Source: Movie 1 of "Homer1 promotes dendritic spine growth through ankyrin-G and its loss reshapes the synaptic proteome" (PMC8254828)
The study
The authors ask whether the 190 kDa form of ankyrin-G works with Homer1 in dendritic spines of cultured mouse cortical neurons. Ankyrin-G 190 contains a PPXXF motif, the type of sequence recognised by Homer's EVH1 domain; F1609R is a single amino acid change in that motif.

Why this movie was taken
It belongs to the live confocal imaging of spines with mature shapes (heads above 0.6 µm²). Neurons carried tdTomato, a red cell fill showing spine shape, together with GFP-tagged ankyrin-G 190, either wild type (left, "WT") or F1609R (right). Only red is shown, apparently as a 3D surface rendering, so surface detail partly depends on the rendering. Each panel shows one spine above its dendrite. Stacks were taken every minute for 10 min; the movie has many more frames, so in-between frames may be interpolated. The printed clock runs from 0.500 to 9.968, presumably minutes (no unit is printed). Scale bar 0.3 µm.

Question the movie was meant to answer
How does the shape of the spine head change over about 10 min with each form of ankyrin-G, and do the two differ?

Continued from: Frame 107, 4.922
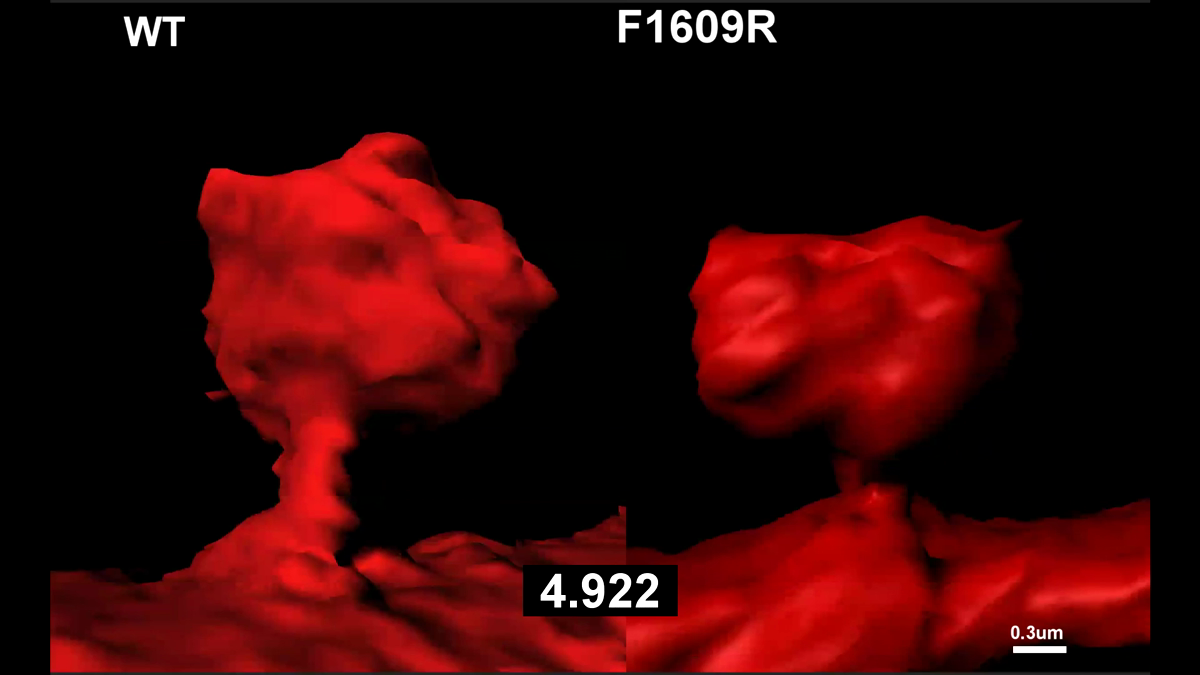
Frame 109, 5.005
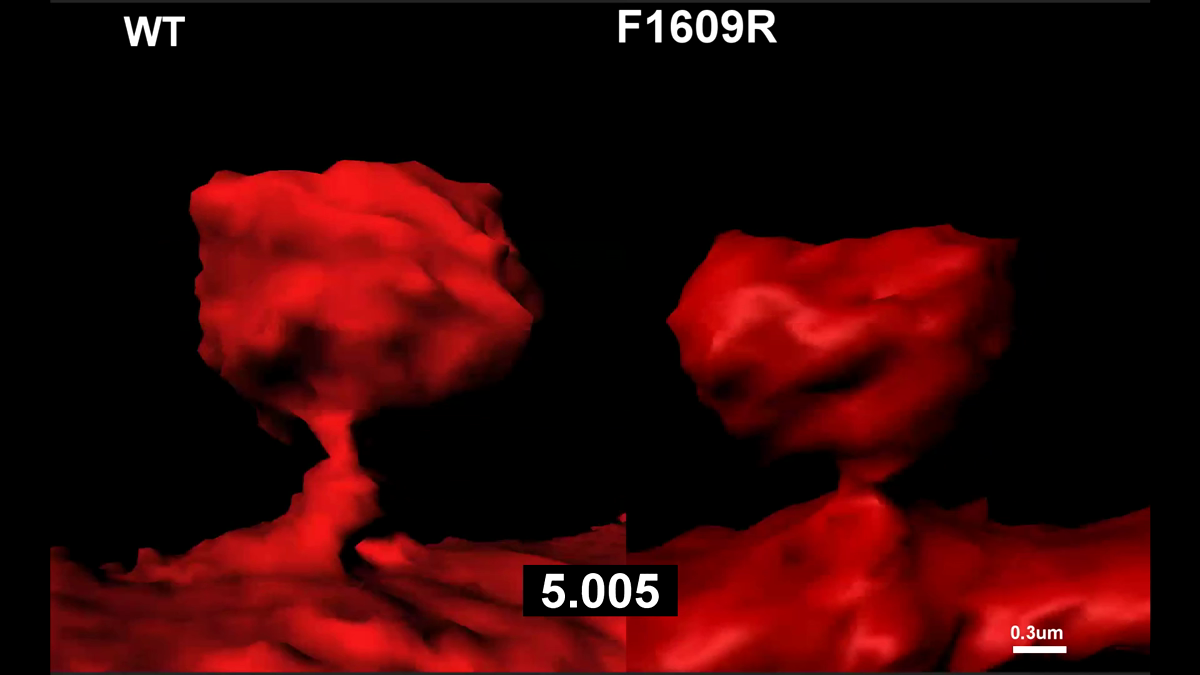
The wild-type spine rounds off its head by withdrawing small protrusions rather than shrinking evenly or sliding back. Its crown knob sinks by about 0.15 µm and the tip of the lateral lobe by about 0.1 µm, with the lobe now blending into the head, while the opposite side edges outward by up to 0.1 µm. Actin supporting the lobe has therefore probably disassembled or spread into the head network after holding it out for about two minutes.

The neck pinches further just beneath the head, to about 0.2 µm. The dendrite rises by about 0.1 µm on one side of it and stays level on the other. One uniform threshold change cannot explain lobes sinking while another side advances, which favours local remodelling, although the neck is near the resolution limit and the dendrite's own surface shifts almost as far.

The F1609R head pushes a blunt point sideways by about 0.15 µm, partly reversing its compactness, while keeping its broad top and pinched neck. Its largest displacement matches the wild type's this time, so the wild type's earlier lead is not consistent.

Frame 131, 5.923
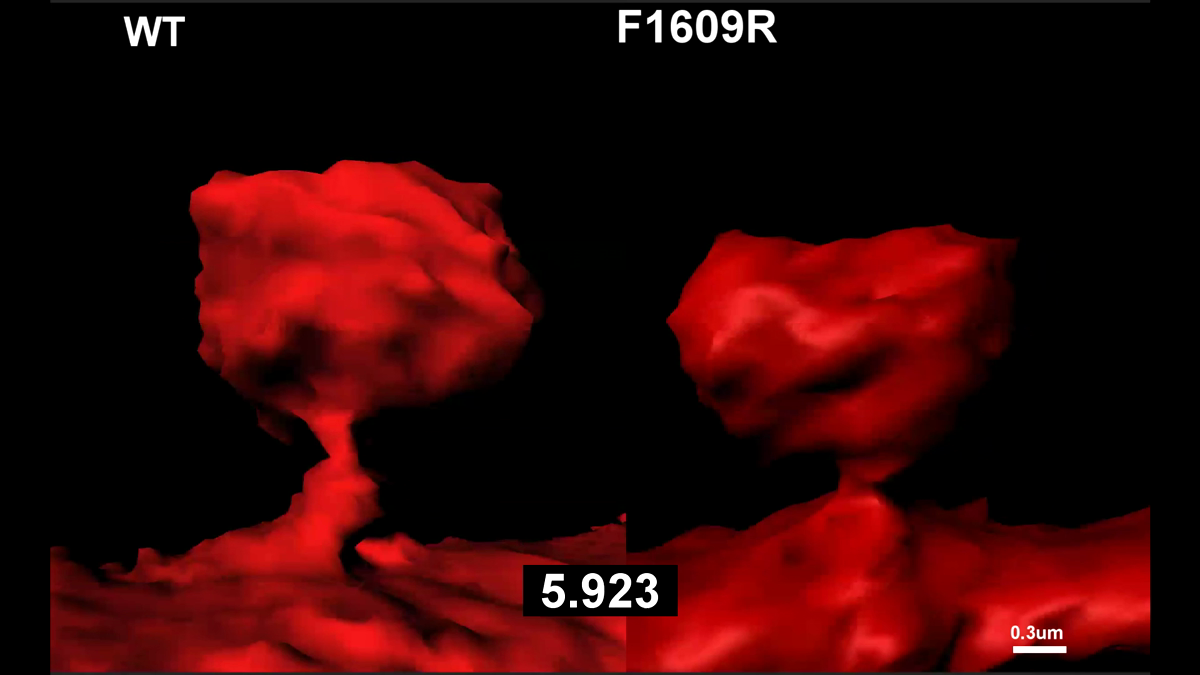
Neither spine visibly remodels over this interval: the wild-type head keeps its rounded outline above a pinched neck, and the F1609R head keeps its broad top and the blunt point on its side. This is almost certainly the sixth stack, held until the next is due near clock 6.0, so it does not show that actin under either membrane has settled.

The record is now five shape changes per spine, with the wild-type outline moving more in the second to fourth and the two about equal in the fifth. The next stack can test whether the wild-type head stays rounded, which would suggest its actin has entered a quieter phase, or puts out new lobes. It can also show whether the F1609R point persists or withdraws like the wild-type peak did. Neither outcome in one spine could be credited to Homer1 binding.

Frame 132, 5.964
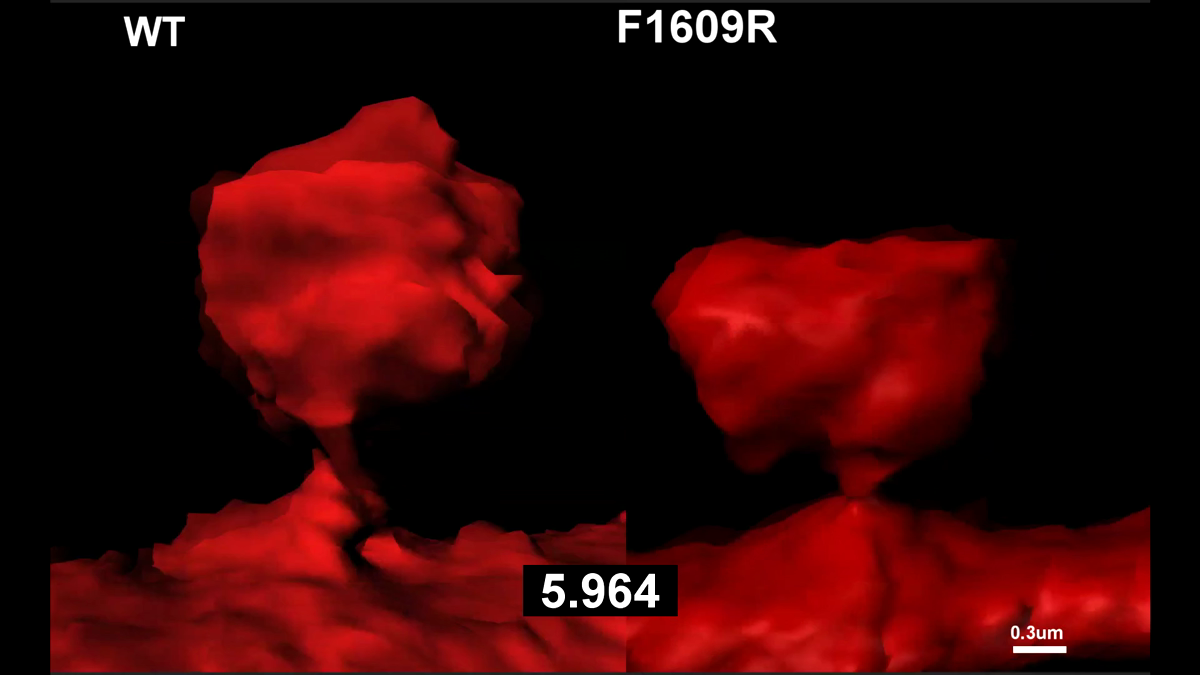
The wild-type spine ends its rounded phase by raising a new peak about 0.35 µm above its crown, so its actin had not gone quiet. The two stacks are still blended here, but the fading older outline shows the near corner and far side of the head drawing in by roughly 0.1 µm. This pairing fits a local burst of actin polymerisation under the crown while the network disassembles or contracts elsewhere, and a uniform threshold change could not produce it.

The wild-type neck nearly vanishes, leaving a pointed stump on the dendrite below the head. The neck has probably become too thin and dim to render, rather than severed.

The F1609R head keeps its sideways point and extends it by less than 0.1 µm, so this protrusion, unlike the first wild-type peak, outlasts one stack. Its far corner pulls in and its underside fills out beside the pinched neck. The wild-type outline again moves more, in one spine per form.

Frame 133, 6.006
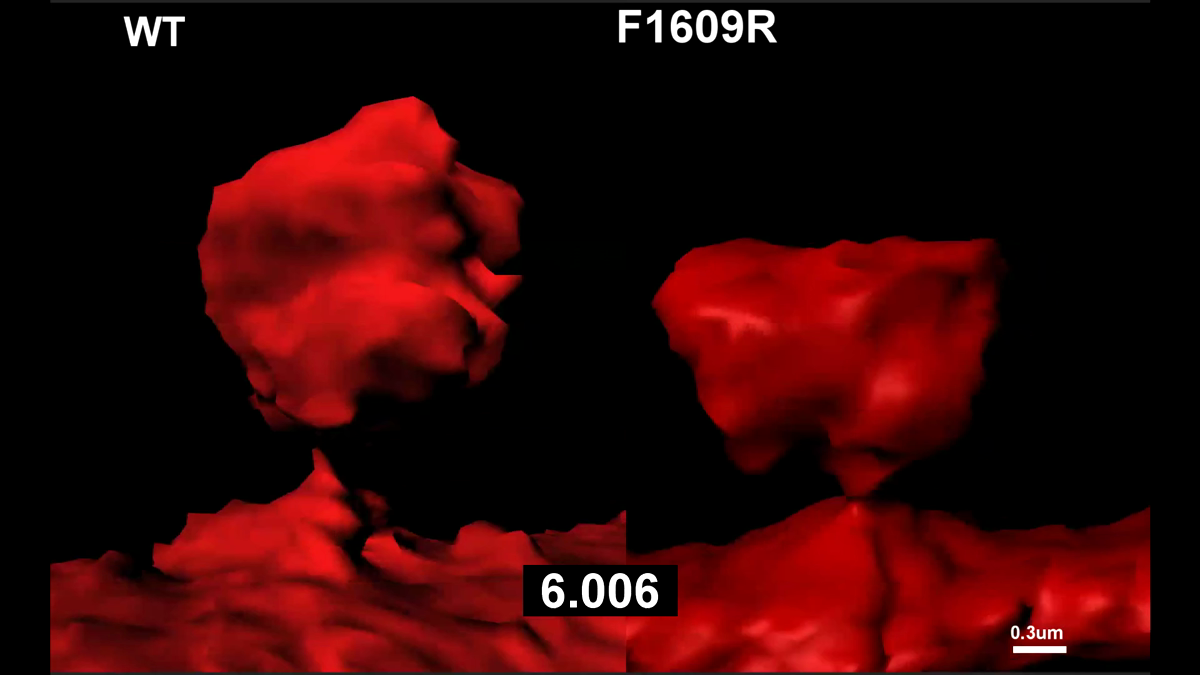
The wild-type spine makes no further move here; the seventh stack simply replaces the sixth, confirming the head's new shape. The crown peak stands fully formed, and one flank, smooth a minute ago, is now cut by clefts into an upper lobe, a small spike and a lower flap. Uneven actin growth and loss along that flank could produce this, though the sharpest edges may be rendering facets.

The faint wild-type neck in the last frame belonged to the fading stack: none is now rendered across a gap of about 0.13 µm between the head and the pointed stump. The head stays in place over the stump, so the neck has more likely thinned below the rendering threshold, holding too little tdTomato, than broken.

The F1609R head keeps its broad top, sideways point and pinched but still rendered neck. Six shape changes per spine are now recorded.

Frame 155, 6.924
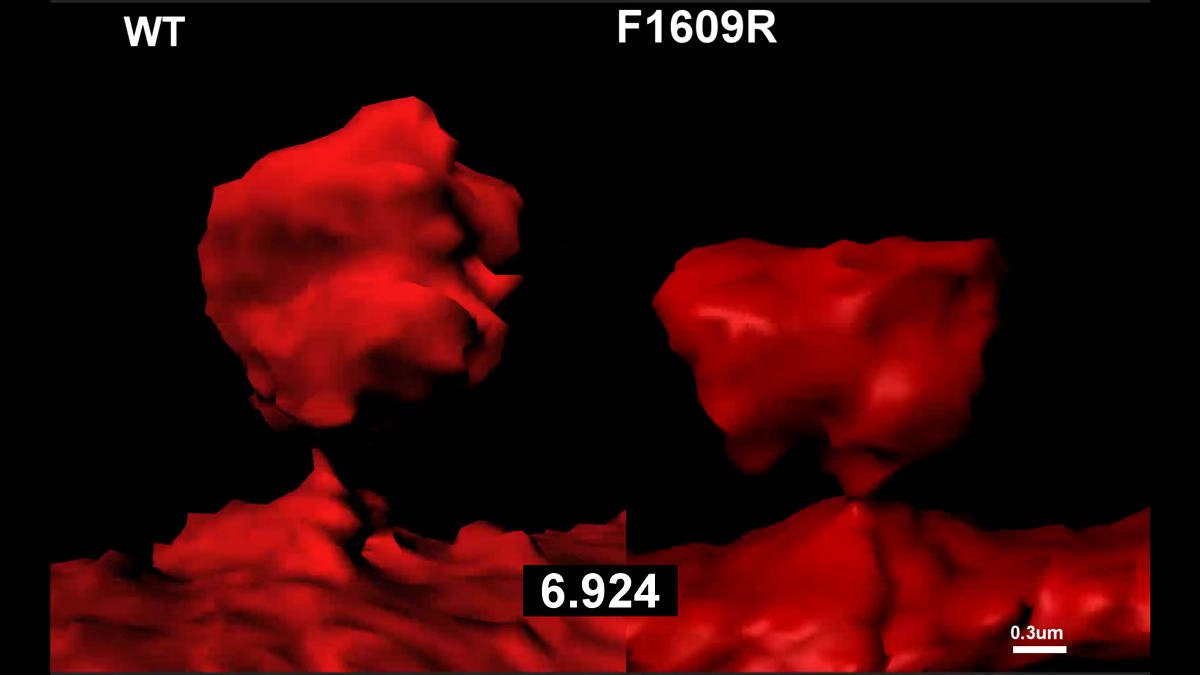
Neither spine visibly remodels over this interval: the wild-type head keeps its crown peak, its clefted flank and the gap above the pointed stump, and the F1609R head keeps its broad top, sideways point and pinched neck. This is almost certainly the seventh stack, held until the next is due near clock 7.0, so the unchanged gap is not a second observation that the wild-type neck is missing.

The next stack can test that gap. If a neck reappears beneath a head that has stayed in place, the neck was probably only too thin or dim to render; a head that drifts off its stump would make real detachment harder to dismiss. It will also show whether the new wild-type peak is as short-lived as the first, and whether the F1609R point lasts into a third stack, which would suggest sustained actin support there.

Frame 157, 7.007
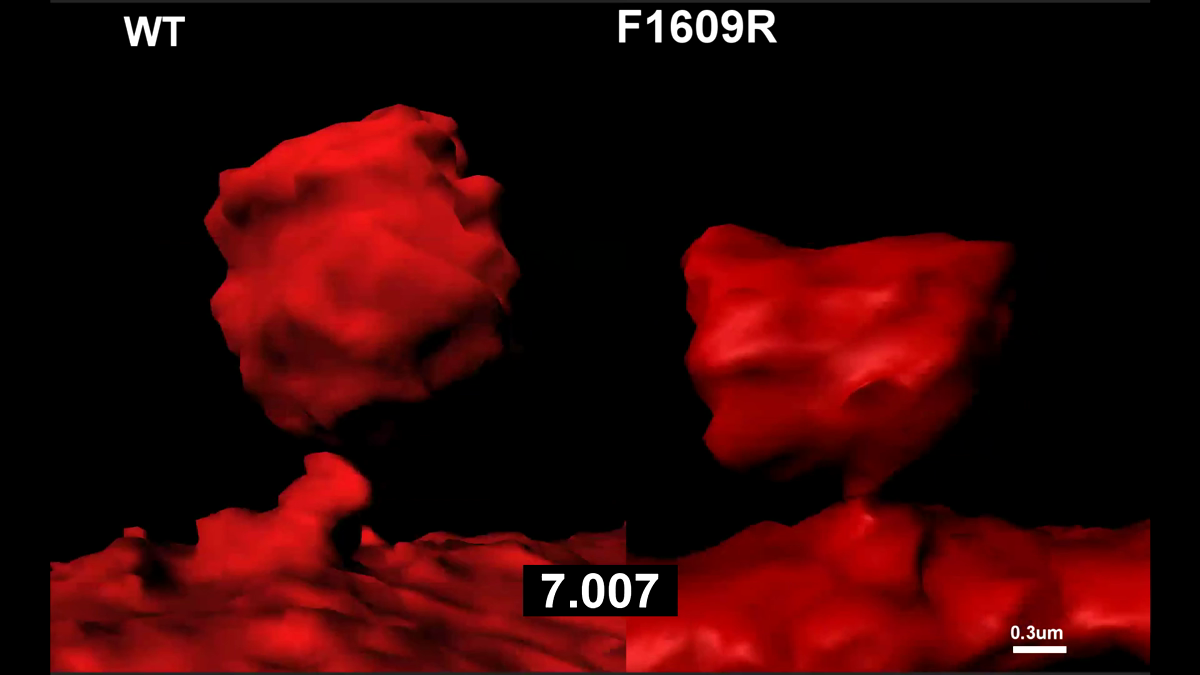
The wild-type neck stays unrendered for a second stack: the pointed stump becomes a blunt knob about 0.35 µm wide, but a gap of roughly 0.1 µm still separates it from the head. The head has not drifted off its stump, which fits a neck too thin or dim to render better than a severed one, although no neck has yet reappeared. Cytoplasm may have returned to the neck base, or the rendering threshold may draw it differently.

The wild-type crown peak, unlike the first, lasts into a second stack, dropping only about 0.05 µm. Its clefted flank largely smooths over as the spike disappears, while the opposite side dents inward by about 0.1 µm, again suggesting local actin assembly and loss.

The F1609R spine withdraws its sideways point by almost 0.2 µm after two stacks, so that protrusion was transient too. A top corner rises by about 0.1 µm, the underside notch fills and the neck barely changes. In this seventh change the mutant outline moves more than the wild type's, the first time it does so.

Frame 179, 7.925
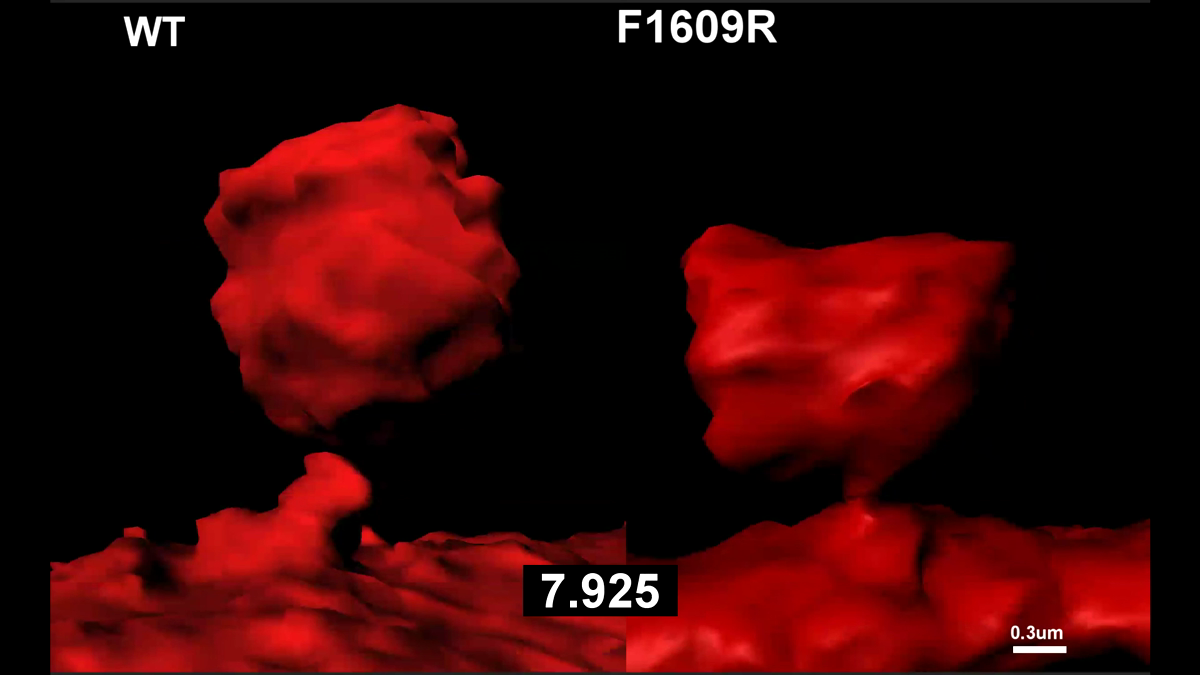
Neither spine visibly remodels over this interval: the wild-type head keeps its crown peak and dented side above the blunt knob, and the F1609R head keeps its raised top corner and narrow neck. This is almost certainly the eighth stack, held until the next is due near clock 8.0, so the wild-type neck has been missing from two stacks and this hold is not a third observation.

The record stands at seven shape changes per spine, with the wild-type outline moving more in five, the two about equal in the fifth and the mutant moving more in the seventh. The next stack can test whether the wild-type neck rejoins its head, and whether the crown peak lasts into a third stack, which would suggest actin support for about two minutes, as under the earlier lateral lobe. It will also show whether the F1609R head stays drawn in at its side or extends there again.

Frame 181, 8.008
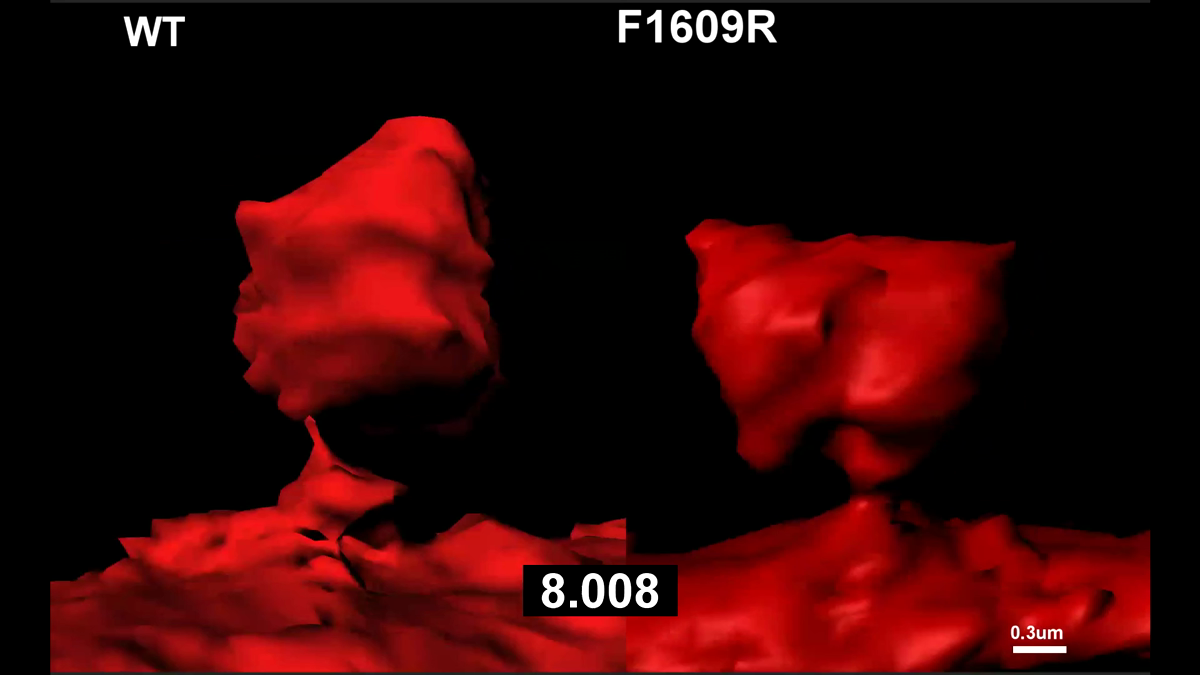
The wild-type spine contracts around most of its head while keeping its crown peak into a third stack, so actin has probably supported that peak for about two minutes, as it did the earlier lateral lobe. The shoulder beside the peak sinks by about 0.3 µm, both flanks draw in by 0.1–0.2 µm, and the peak itself drops only about 0.07 µm, leaving a head about 20% smaller in outline. Net actin disassembly or myosin contraction could produce this.

The wild-type neck reappears as a fine thread rising from a broadened base to touch, or almost touch, the head. This supports a thin neck over a severed one. A uniform threshold change would not shrink the head and reveal the neck together, though a tilt could contribute.

The F1609R head keeps its broad top and stays drawn in at its sides. Its lower corner slides about 0.2 µm toward the neck and becomes a hanging lobe, a deep notch reopens between the two, and the neck pinches again. In this eighth change the wild-type outline moves only slightly more than the mutant's, still in one spine per form.

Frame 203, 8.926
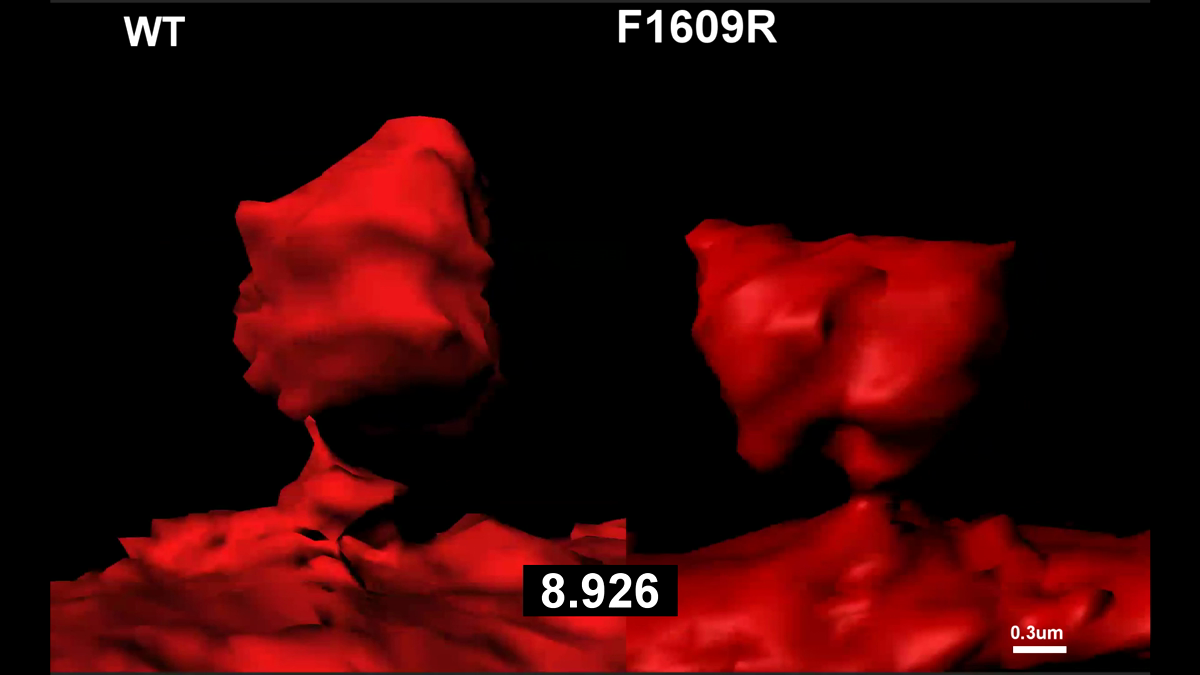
Neither spine visibly remodels over this interval: the wild-type head keeps its contracted outline, crown peak and thread-like neck, and the F1609R head keeps its broad top, reopened notch and pinched neck. This is almost certainly the ninth stack, held until the next is due near clock 9.0, so the thread is still a single observation of a rejoined wild-type neck, and the peak has not yet been shown to outlast about two minutes.

The record stands at eight shape changes per spine: the wild-type outline moved more in five, the two about equally in the fifth and eighth, and the mutant more in the seventh. The next stack can show whether the wild-type head stays contracted or swells again, as expected if actin loss or myosin tension there is passing, and whether its neck thickens. It will also show whether the F1609R lower lobe, now close to the neck, spreads outward again.

